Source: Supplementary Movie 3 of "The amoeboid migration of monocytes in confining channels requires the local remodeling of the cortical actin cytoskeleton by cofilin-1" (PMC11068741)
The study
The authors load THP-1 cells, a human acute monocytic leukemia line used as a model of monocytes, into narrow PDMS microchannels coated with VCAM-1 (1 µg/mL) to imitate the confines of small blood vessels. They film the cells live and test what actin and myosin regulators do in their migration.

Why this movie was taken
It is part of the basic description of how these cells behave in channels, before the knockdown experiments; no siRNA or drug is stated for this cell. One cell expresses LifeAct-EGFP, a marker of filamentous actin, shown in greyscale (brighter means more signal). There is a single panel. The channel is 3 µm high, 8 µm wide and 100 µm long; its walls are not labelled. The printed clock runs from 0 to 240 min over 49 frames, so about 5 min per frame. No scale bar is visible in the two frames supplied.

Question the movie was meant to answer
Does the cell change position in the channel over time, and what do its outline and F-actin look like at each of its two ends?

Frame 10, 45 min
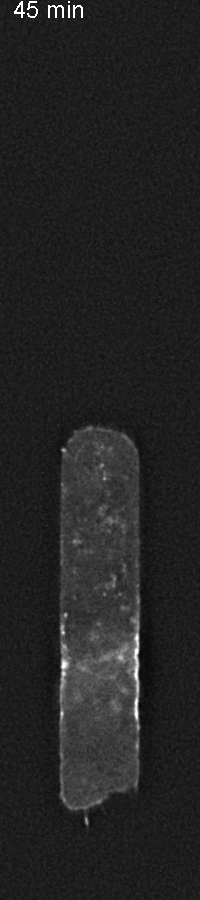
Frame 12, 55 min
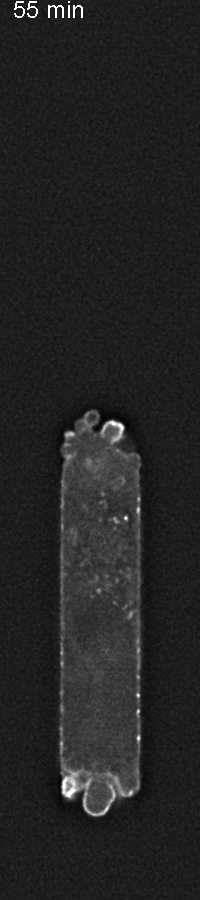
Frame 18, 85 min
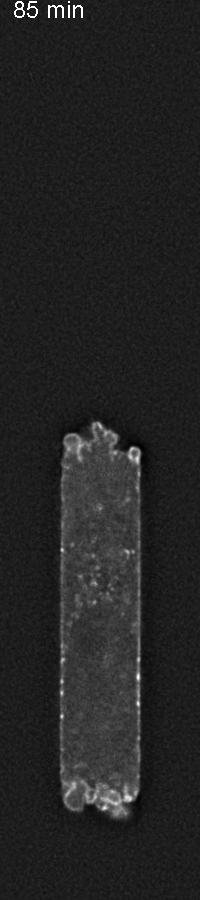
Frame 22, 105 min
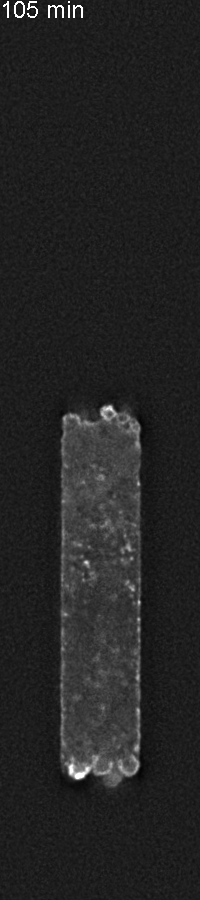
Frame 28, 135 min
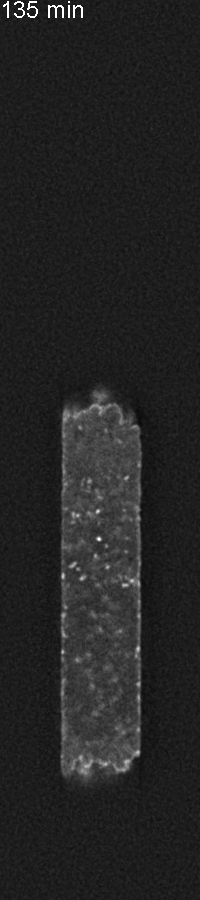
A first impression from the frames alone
F-actin features recur at one internal border: band at 45 min, row of puncta at 140-175 min, oblique edge with a bright wall at 225 min. Seen: the 45 min band joins a bright stretch of wall. At 140, 155 and 175 min a row of puncta crosses the cell at the curved front edge of the smooth zone, with bright wall dots behind it in several frames. At 225 min a faint oblique border meets a bright stretch of the same wall. The 45 min band is some micrometres nearer the rear than the later row. Inference: the smooth zone is probably the nucleus, and its front edge may be a repeated site of actin assembly, such as a perinuclear collar that sometimes contracts. The notes treat these events separately.

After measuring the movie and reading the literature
Actin band forms behind an internal border
In one confined monocyte-like cell, a steady internal border divides an actin-dotted front half from a smoother rear half, but a bright actin band seen in 1 of 49 frames, and most bright side-wall spots, lie several micrometres behind that border rather than on it, and the apparent rows of dots are not shown to be more than the edge of the dotted area.

Decisive tests are missing: this movie has no nuclear or myosin label, no z-stack and no focal-plane record. What follows is one cell.

The cell is divided by an internal border. Ahead of it lie many F-actin puncta; behind it, in many frames, the interior is smooth. The border stays 17.5 ± 1.0 µm from the rear in 28 frames (16-43), and averaged images show a curved edge with a dim region just behind.

The first reader proposed that three actin features recur at this border. Measurement separates them. The 45 min band is real but occurs in 1 of 49 frames: interior signal 11-14 µm from the rear is 90.7, against 61.7 ± 4.0 in the others. It peaks at 12.9 µm, about 4.5 µm behind the border, with no excess at the border itself. It joins bright stretches of both walls and is followed by a puncta cluster. Bright walls, including that at 225 min, also lie behind the border: the wall is brighter there in 44 of 49 frames on each side, with medians near 11 µm from the rear. The rows at 140-175 min are visible by eye, yet 0 of 28 frames beats the chance edge of a puncta field. That test finds rows of 12 but often misses 8, so sparse rows remain possible.

Several results weigh against a simple nuclear reading. The smooth zone fills with puncta in some frames, probably through focus, as Movies 4 and 5 show for one siRNA-treated cell in two planes; my focus proxy was weak (r = 0.30). No clear rear border is seen, and the dim part is narrow. In favour, Movie 2 shows a ~14 µm myosin-poor zone with sharp ends. In Movie 1 an actin-rich zone sits ahead of a dark stripe, about 27-31 µm from the rear, not behind it. The full set repeats in 0 of 5 movies.

Best reading: side-wall F-actin is enriched alongside a probable nucleus and once became a transverse band. Cause, contraction and function are untested. Stage drift cannot be separated from cell movement, so a wall mark is unlikely but not excluded.

The paper uses this movie only for end curvature; Figures 1, 2 and 4 and the legends do not show the feature. Nearest known work is the central actin pool of compressed leukocytes (PMC12307229), then perinuclear actin in constrictions (PMC4796365). What is left as new is the band's position behind the border, once, in one cell.

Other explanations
1. Rows are the edge of the puncta field (~75% for the rows). For: 0/28 frames beat chance; density just ahead of the border is flat, 3.6-4.1 per µm. Against: low power for rows of ~8; frame 29 has 8 in the strip against 2.5 expected, p = 0.185.
2. Focal-plane change (~70% that it explains when the zone looks smooth). For: zone fills with puncta in frames 8, 11, 13, 28, 49 (counts 9-44); Movies 4 and 5, one cell in two planes, differ the same way. Against: focus not independently measured; edge slope correlates only r = 0.30. It could also contribute to the band, but interior and both walls brighten to values no other frame reaches.
3. Confinement-induced central or perinuclear actin (~35% for the band). For: known in dendritic cells. Against: published central pool lies ahead of the nucleus; this band is behind the presumed nuclear front.
4. Brief contractile ring (~25% for the band). For: transverse band, rounded nearly bleb-free ends in frame 10. Against: no visible waist, no myosin label, one frame.
5. Fixed mark on channel wall (~10%) or uneven illumination (~3%). Against: bright zone shifts ~100 px in the image while staying 10-12 µm from the rear. Caveat: channel walls are unlabelled, so stage drift carrying cell and channel together is not excluded.

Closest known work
PMC12307229 (opened, passages; nearest): compression triggers a central F-actin pool between cell front and nucleus in LifeAct-eGFP dendritic cells confined at 3-8 µm. Same: leukocyte, LifeAct, ~3 µm confinement, actin gathered mid-cell. Different: cell type, nuclear label there; our band is behind the border. Left as new: only that position and the one-frame band, in one unlabelled cell.
PMC4796365 (opened, passages): Arp2/3 actin around the dendritic-cell nucleus in narrow constrictions, pushing laterally. Same: actin beside a confined nucleus. Different: tight constriction; here a uniform 8 µm wide channel.
PMC12889812 (not opened; abstract opening): Cdc42/WASP central actin in confined zebrafish neutrophils.
PMC9189428 (not opened; abstract opening): podosomes in monocytes, a possible identity of the puncta.

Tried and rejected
Shared front-border site for band, rows and bright wall: rejected as stated. Row excess: 0 of 28 frames, with poor power for short rows. Fixed wall mark: argued against, not excluded, because stage drift cannot be separated from cell movement. Left-wall edge slope as focus proxy: weak, r = 0.30. First run of the row test crashed and was rewritten. The change-point locator failed in many early and late frames; frame 10's intensity dip at 17.0 µm supports the border position there, frame 46's dip (23.9 µm) does not.

